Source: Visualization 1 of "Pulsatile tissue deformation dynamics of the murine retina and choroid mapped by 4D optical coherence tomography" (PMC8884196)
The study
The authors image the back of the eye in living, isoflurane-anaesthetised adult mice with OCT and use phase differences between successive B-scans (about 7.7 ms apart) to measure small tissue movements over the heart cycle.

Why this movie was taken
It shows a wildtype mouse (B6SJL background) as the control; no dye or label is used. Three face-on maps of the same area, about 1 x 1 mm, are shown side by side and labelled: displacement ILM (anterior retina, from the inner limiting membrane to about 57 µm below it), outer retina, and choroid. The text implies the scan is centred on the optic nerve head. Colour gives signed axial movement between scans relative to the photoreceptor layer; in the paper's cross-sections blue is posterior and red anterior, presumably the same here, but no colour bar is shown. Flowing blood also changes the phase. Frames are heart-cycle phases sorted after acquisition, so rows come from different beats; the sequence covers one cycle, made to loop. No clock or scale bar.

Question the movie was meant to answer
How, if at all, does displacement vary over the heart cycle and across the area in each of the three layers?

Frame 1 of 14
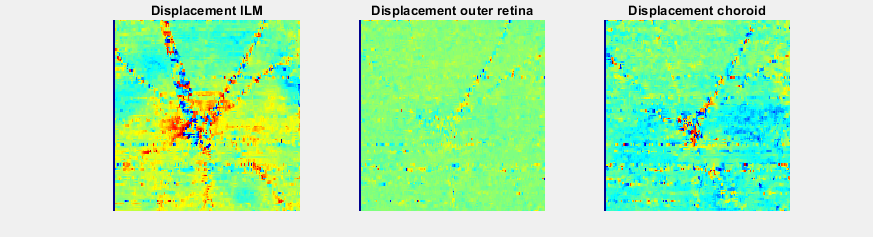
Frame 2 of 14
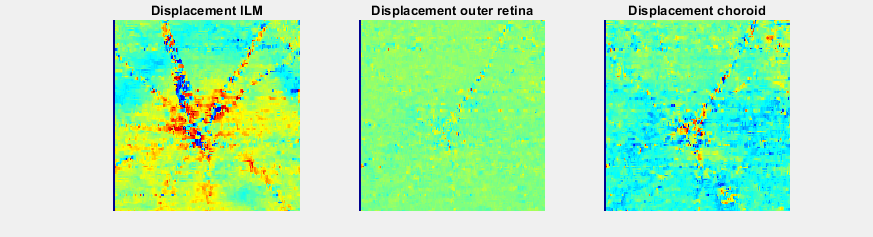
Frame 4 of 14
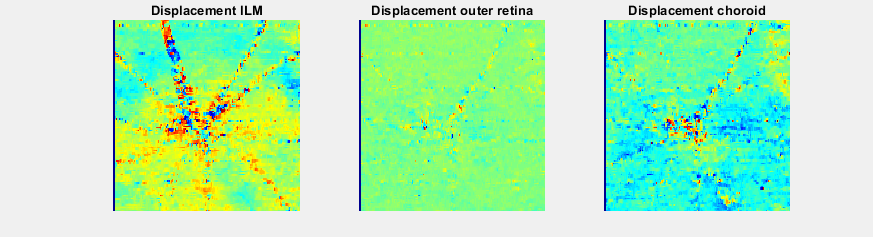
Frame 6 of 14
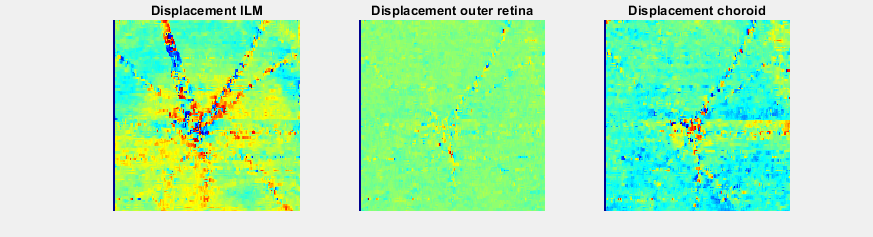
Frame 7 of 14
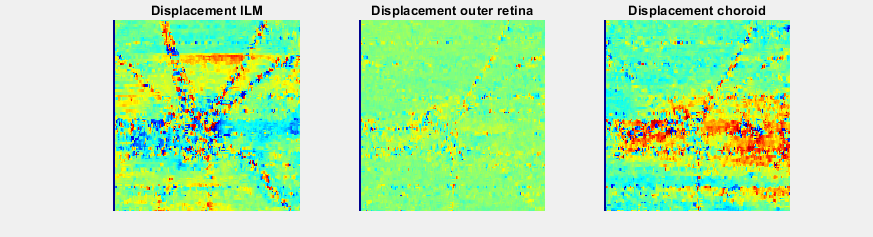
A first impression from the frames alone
A small inner-retinal island opposes its surroundings and lies beside a lasting spot of choroidal speckle. The frames show a rounded patch, roughly a tenth of the field across, drifting slightly posteriorly in the slow phase and moving anteriorly in frames 8–10 while the tissue around it does the reverse. Next to it, partly overlapping in face-on position, the choroid has a compact mixed-sign patch in frames 2–5 and 8–11, while most choroid around it is smooth outside the fastest rows. The earlier notes did not link these. Mixed-sign speckle can mean fast flow, so a large choroidal vessel or a feeder crossing the sclera may sit there and drive a local pulse, which is a guess. Weak signal, shadow from the oblique vessel or a segmentation error could also cause either patch.

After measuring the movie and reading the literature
Retina patch moves backwards over choroid speckle streak
In one healthy mouse eye, a patch of inner retina about 0.14 mm wide moves opposite to the retina around it over the averaged heartbeat, and it overlaps an oblique streak of disturbed signal in the choroid that may, but has not been shown to, be a large blood vessel.

Two limits come first. No angiogram or B-scan of this site is published, so whether a vessel lies there cannot be tested. And of ten reversed inner-retinal patches in the two eyes filmed, only this one overlies a choroidal streak.

Each heartbeat moves the layers of the mouse retina by nanometres. In this control eye most inner retina around and below the disc drifts slightly forward for most of the cycle, then moves backward against the photoreceptors during the brief pulse, while the choroid does the reverse. One patch disobeys. Between the lower vessel trunk and an oblique vessel, about 0.14 mm across, it goes back when its neighbours go forward and forward when they go back (correlation over the cycle -0.96). It was outlined on fast frames, so its reversal in slow frames is an independent check. All 13 sampled rows show it in each of frames 9-11; rows come from different beats, so one bad beat cannot make it.

Beneath it the choroid has the largest disturbed area not explained by a retinal vessel: an oblique streak, with more than twice the local speckle even in slow frames. About two thirds of the island lies over it. The inner-retinal anomaly follows the streak, which none of 3,000 random placements in the lower field matched. Over the whole field, 764 of 3,000 did, because the top of the field shares the island's sign without a streak. The observation therefore holds locally, and the 'spot' is a streak.

A retinal-vessel shadow is unlikely: the layers above are quieter than nearby, and outer-retina reflectivity is not dark. Simple segmentation errors predict the wrong direction, but are not excluded. Weak choroidal signal could make the streak, though not the island.

A large choroidal vessel is plausible. If it swelled with the pulse it should push the photoreceptors forward and make the inner retina look more posterior; the opposite is seen. A compressed vein or a stiffer site fits better; this is inference. A general link between layers is the main rival: inner-retinal and choroidal motion are inversely related in both eyes (Spearman near -0.75), but only weakly (-0.29) in the control's lower field once the island is removed.

All seven figures were opened. The paper prints the island, unmarked, in Fig. 6, and describes neither it nor the streak. The same group's rat study reports stronger local pulsation near large choroidal vessels. What is left as new is the reversed sign, at one site in one animal.

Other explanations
1. General layer coupling or regional strain, with the streak coincidental (about 40%). For: 9 of 10 reversed patches have no streak. Off-vessel fast maps of ILM and choroid are inversely related in both eyes (Spearman -0.74 and -0.75), though pixels are not independent and the layers share a reference. Against: in the control's lower field without the island the relation falls to -0.29, and island pixels more than 4 px from the streak have ILM +0.18 over near-normal choroid (+0.39 vs +0.38, frame 10), so coupling does not fully explain it either.
2. Shadow or flow trail from a retinal vessel (under 5%). Against: speckle in the overlying layers is lower than nearby (ILM 0.040 vs 0.067, outer retina 0.021 vs 0.026); no dark patch in reflectivity.
3. Segmentation error (about 10%). A reference band in the choroid would make the ILM more negative. An RPE line too far forward would turn the choroid slab to noise, but should pull the ILM to zero, not reverse it (inference). Not excludable without B-scans.
4. Weak choroid signal making the streak (about 25% for the streak; does not explain the island). Fig. 7c shows phase variance rising as SNR falls; choroid reflectivity at the site is not shown.
5. Reference offset (about 10%). This should shift ILM and choroid the same way. Outside the streak (guard 2 px) ILM is raised (+0.16 to +0.19, frames 8-10) while choroid is lowered or equal (+0.19, +0.21, +0.37 vs +0.45, +0.44, +0.38). Few pixels (122) and smoothing limit this.
6. Sideways motion over a bump predicts a two-sided pattern; the island is one-sided (inference).
7. Beat-sorting error makes horizontal bands; the island is bounded on both sides and present in every sampled row.

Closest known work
Nearest: PMC5562765 (passages opened; same group, rat). Same: phase OCT, heart-gated maps, locally increased pulsation around the disc and near larger choroidal vessels, checked with OCTA. Differs: retina versus chorioscleral slab and greater amplitude; the passages read report no reversed inner-retinal patch. What is left as new: the reversed sign in the inner retina, at one site.
PMC8606136 (passages opened; human). Same: heartbeat deformation by OCT phase. Differs: nerve fibre layer beside retinal vessels.
PMC8961769 (passages opened; human choroidal macrovessels). Same: one large choroidal vessel alters the overlying retina. Differs: static elevation.
PMC6800952 (abstract opening only): focal RPE elevations over single choroidal vessels, static.
PMC8884196 is the source paper (opened).

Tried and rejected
Distance from retinal vessels as the cause: ILM value rises with distance at lower right (-0.16 to +0.17) but hardly at right of the disc (-0.30 to -0.27), and the lower-field correlation falls from 0.47 to 0.29 without the island. Phase wrapping in the streak: few values reach the ends of the scale. Choroid speckle as a general marker of reversal: fails for 5 of 6 patches here and 4 of 4 in the VLDLR eye. Whole-column reversal including the choroid: not supported, since choroid outside the streak keeps its normal sign. Searches on pulse-induced strain and choroidal arteries gave nothing closer.

